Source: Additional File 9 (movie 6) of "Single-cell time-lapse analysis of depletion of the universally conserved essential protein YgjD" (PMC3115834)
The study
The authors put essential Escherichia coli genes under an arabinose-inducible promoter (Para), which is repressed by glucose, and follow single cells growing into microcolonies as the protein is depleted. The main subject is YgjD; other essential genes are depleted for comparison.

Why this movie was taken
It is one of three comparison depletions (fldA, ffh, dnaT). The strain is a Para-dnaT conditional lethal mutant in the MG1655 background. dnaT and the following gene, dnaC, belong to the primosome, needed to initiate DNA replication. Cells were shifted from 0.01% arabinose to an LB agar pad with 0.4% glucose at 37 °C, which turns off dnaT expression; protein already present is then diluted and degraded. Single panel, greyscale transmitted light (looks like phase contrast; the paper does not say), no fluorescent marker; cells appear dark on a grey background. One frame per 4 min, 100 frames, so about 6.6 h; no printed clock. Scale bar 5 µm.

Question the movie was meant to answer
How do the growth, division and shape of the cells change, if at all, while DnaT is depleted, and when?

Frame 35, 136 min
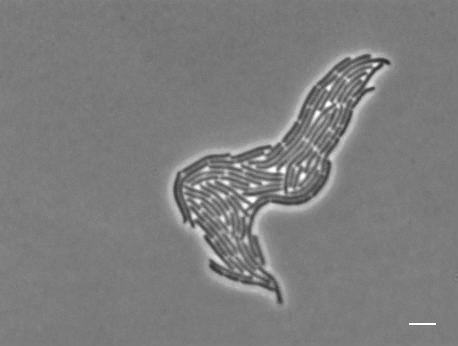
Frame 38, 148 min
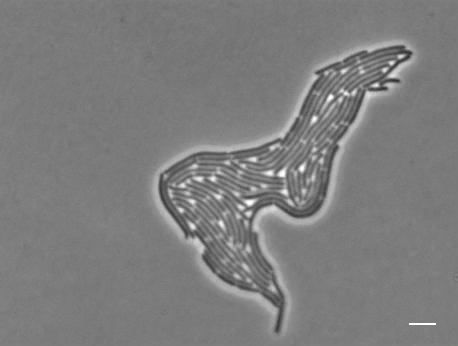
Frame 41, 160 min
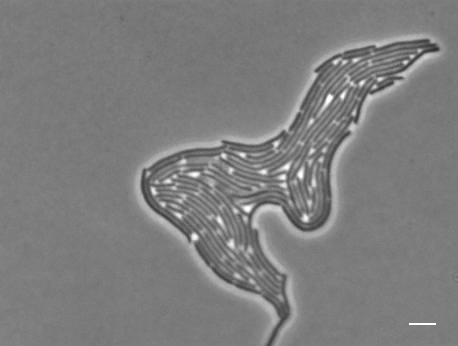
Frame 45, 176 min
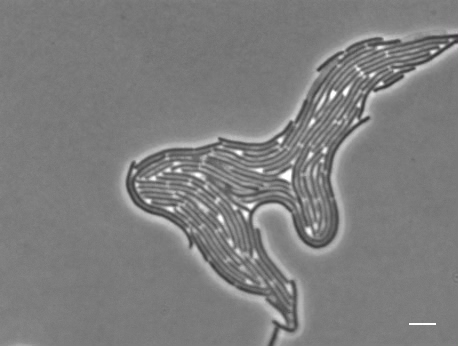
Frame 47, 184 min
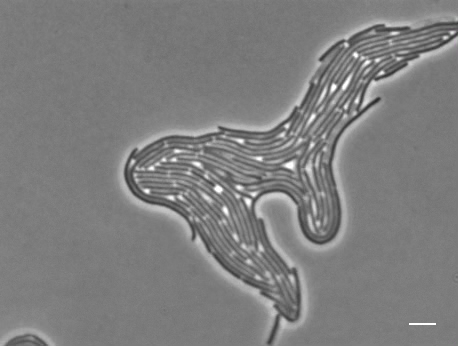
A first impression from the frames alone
Filaments seem to elongate by a constant length per minute rather than in proportion to their length. Lengths in the notes for the corner pair are about 9, 13, 17 and 22 µm at 136, 148, 160 and 176 min, or 0.33, 0.33 and 0.31 µm/min while length more than doubles. The lengthening doubling times reported (25, 32, 44 min) are what linear growth would give, so no progressive loss of growth machinery is needed over that window. The notch filament behaves similarly at a lower rate: about 30, 34.5, 36 and 38 µm at 228, 268, 280 and 296 min, or 0.11-0.13 µm/min, before slowing. Linear growth at even width is expected if a fixed number of chromosome copies limits mRNA and ribosome output, and DNA-limited growth has been reported for E. coli with blocked replication. That would make the growth curve an indirect sign of replication arrest in an unlabelled movie. It rests on two objects and rough lengths.

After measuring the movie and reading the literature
DnaT-starved filaments lengthen steadily, not exponentially
In one colony of bacteria running out of a DNA-replication protein, four of four traced filaments lengthened at a nearly constant 0.2-0.3 µm per minute for about 40 minutes instead of accelerating, but four of four colonies losing unrelated proteins also stopped growing exponentially, so the curve alone does not show that DNA is the limit.

Three tests this claim needs cannot be run here: chromosome counts per filament, a division-only block, and a second dnaT colony. The one specificity test that could be run came out against it: in 4 of 4 movies of cells losing a non-replication protein, colony growth also stops being exponential.

What is seen is narrower. In one DnaT-depleted colony I traced the four edge filaments whose two ends could be followed. The outer corner filament matches the first reader: 9.9, 13.2, 17.3 and 22.1 µm at 136, 148, 160 and 176 min. In 4 of 4 filaments a straight line fits better than an exponential for about 40 min, at 0.20-0.32 µm/min, and this survives added end-point noise; simulated exponentials sampled the same way are recognised in at least 94% of runs. Whether growth is truly linear or gently decaying is not settled: linear is better in two filaments and tied in two.

Outside that window the claim weakens. Followed to 196 min, the corner filament slows, and a decaying rate fits better. Before 140 min its short record cannot separate linear from exponential. The notch filament's far end is hidden; measured from a neighbour's end, its extension rate halves from 0.17 to 0.085 µm/min, against the reader's constant rate.

The whole colony leaves exponential growth near 112 min, before the last tracked divisions at about 136 min (Figure S3C). With gaps excluded, relative growth falls from 0.041 to 0.025 per min while absolute growth still rises, so the colony is sub-exponential, not strictly linear. The single wild-type movie stays exponential to a larger size than the dnaT colony had at its break, which argues against crowding.

The cause is inferred. Colonies losing FldA and YgjD have linear phases in area, so linearity is not a sign of replication arrest. Any unrenewed limiting component would give it. For dnaT that is plausibly the genome: replication-blocked E. coli, including dnaC2 mutants, grow sub-exponentially toward linear, while FtsZ-depleted cells keep accelerating (PMC11666246). I put genome dilution as main cause at about 60%, with general decline the chief rival.

The source paper plots only division size for dnaT. What is left as new is a further instance: DnaT depletion in LB, four filaments, one colony. Early doubling at the stated frame interval is surprisingly fast, so absolute rates are less certain than shapes.

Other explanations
1) Smooth decay of relative growth rate (general failure, SOS, pre-lysis). For: Gompertz wins for A over 136-196 min and for gap-filled colony area (36.3 vs 54.4); ties linear in B and C; notch filament slows. Against: linear is better in A (136-176) and J. It overlaps with genome dilution, which also predicts a smooth approach to linear. ~27%.
2) Another unrenewed growth factor, as in the fldA, ffh and ygjD depletions. For: similar colony kinetics in 4 of 4. Against: DnaT/DnaC have no known direct growth role (established knowledge). ~9%.
3) Crowding, nutrient or segmentation artefact. For: gap filling exaggerates linearity. Against: wild type exponential by the same method; the relative-rate fall survives three threshold pairs. ~2%.
4) Elongation confined to fixed zones, linear in any filament. Not excluded here (no division-only block); FtsZ-depleted cells in PMC11666246 argue against. ~2%.

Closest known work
Nearest: PMC11666246 (eLife 2024; opened, passages read). CRISPRi-oriC 1N E. coli filaments have sub-exponential growth converging toward linear, dnaC2 1N cells similar, FtsZ-depleted multi-N cells accelerate; genome dilution limits RNA polymerase and ribosome activity. It cites a 2018 model (Lin and Amir) predicting the switch from exponential to linear when DNA and mRNA limit. Same: replication block, filaments, sub-exponential to near-linear growth. Left as new: only that it is seen under DnaT depletion, in LB, in 4 unlabelled filaments of 1 colony.
PMC11019786 (opened, passages): B. subtilis replication arrest in LB, elongated and still translating; no single-cell growth law in the passages read.
PMC11996336 (opened, abstract only): model of non-exponential growth with DNA-proportional transcription.
PMC3308344 (not opened, abstract): dnaC2 arrest.
No DnaT-depletion growth kinetics found (one search).

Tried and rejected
Crowding/nutrient/method artefact: wild type stays exponential, Td 19.7 min (a Gompertz fit is slightly better but with decay only 0.0003 per min). End-point error: 0.3 µm noise does not reverse linear over exponential. Gap filling as sole cause: correction keeps a relative-rate fall of about 40% but removes strict colony linearity. Early lysis: A disappears only at 200 min. Replication specificity: rejected, 4 of 4 other depletions sub-exponential; for ygjD the gap-corrected rate is noisy (dip at 156-176 min), so its linearity is less exact than the gap-filled fit; ffh fits Gompertz better than linear (42.6 vs 74.8). My earlier statements that fldA was unusable and that C was uninformative were wrong; both are now tested. Constant slope of the notch filament: not upheld. First J trace had path spurs and was redone. Caution: at 4 min/frame early dnaT colony doubling is 15-17 min, faster than wild type, so the stated interval or strain/day differences are uncertain; absolute rates may rescale, curve shape would not.

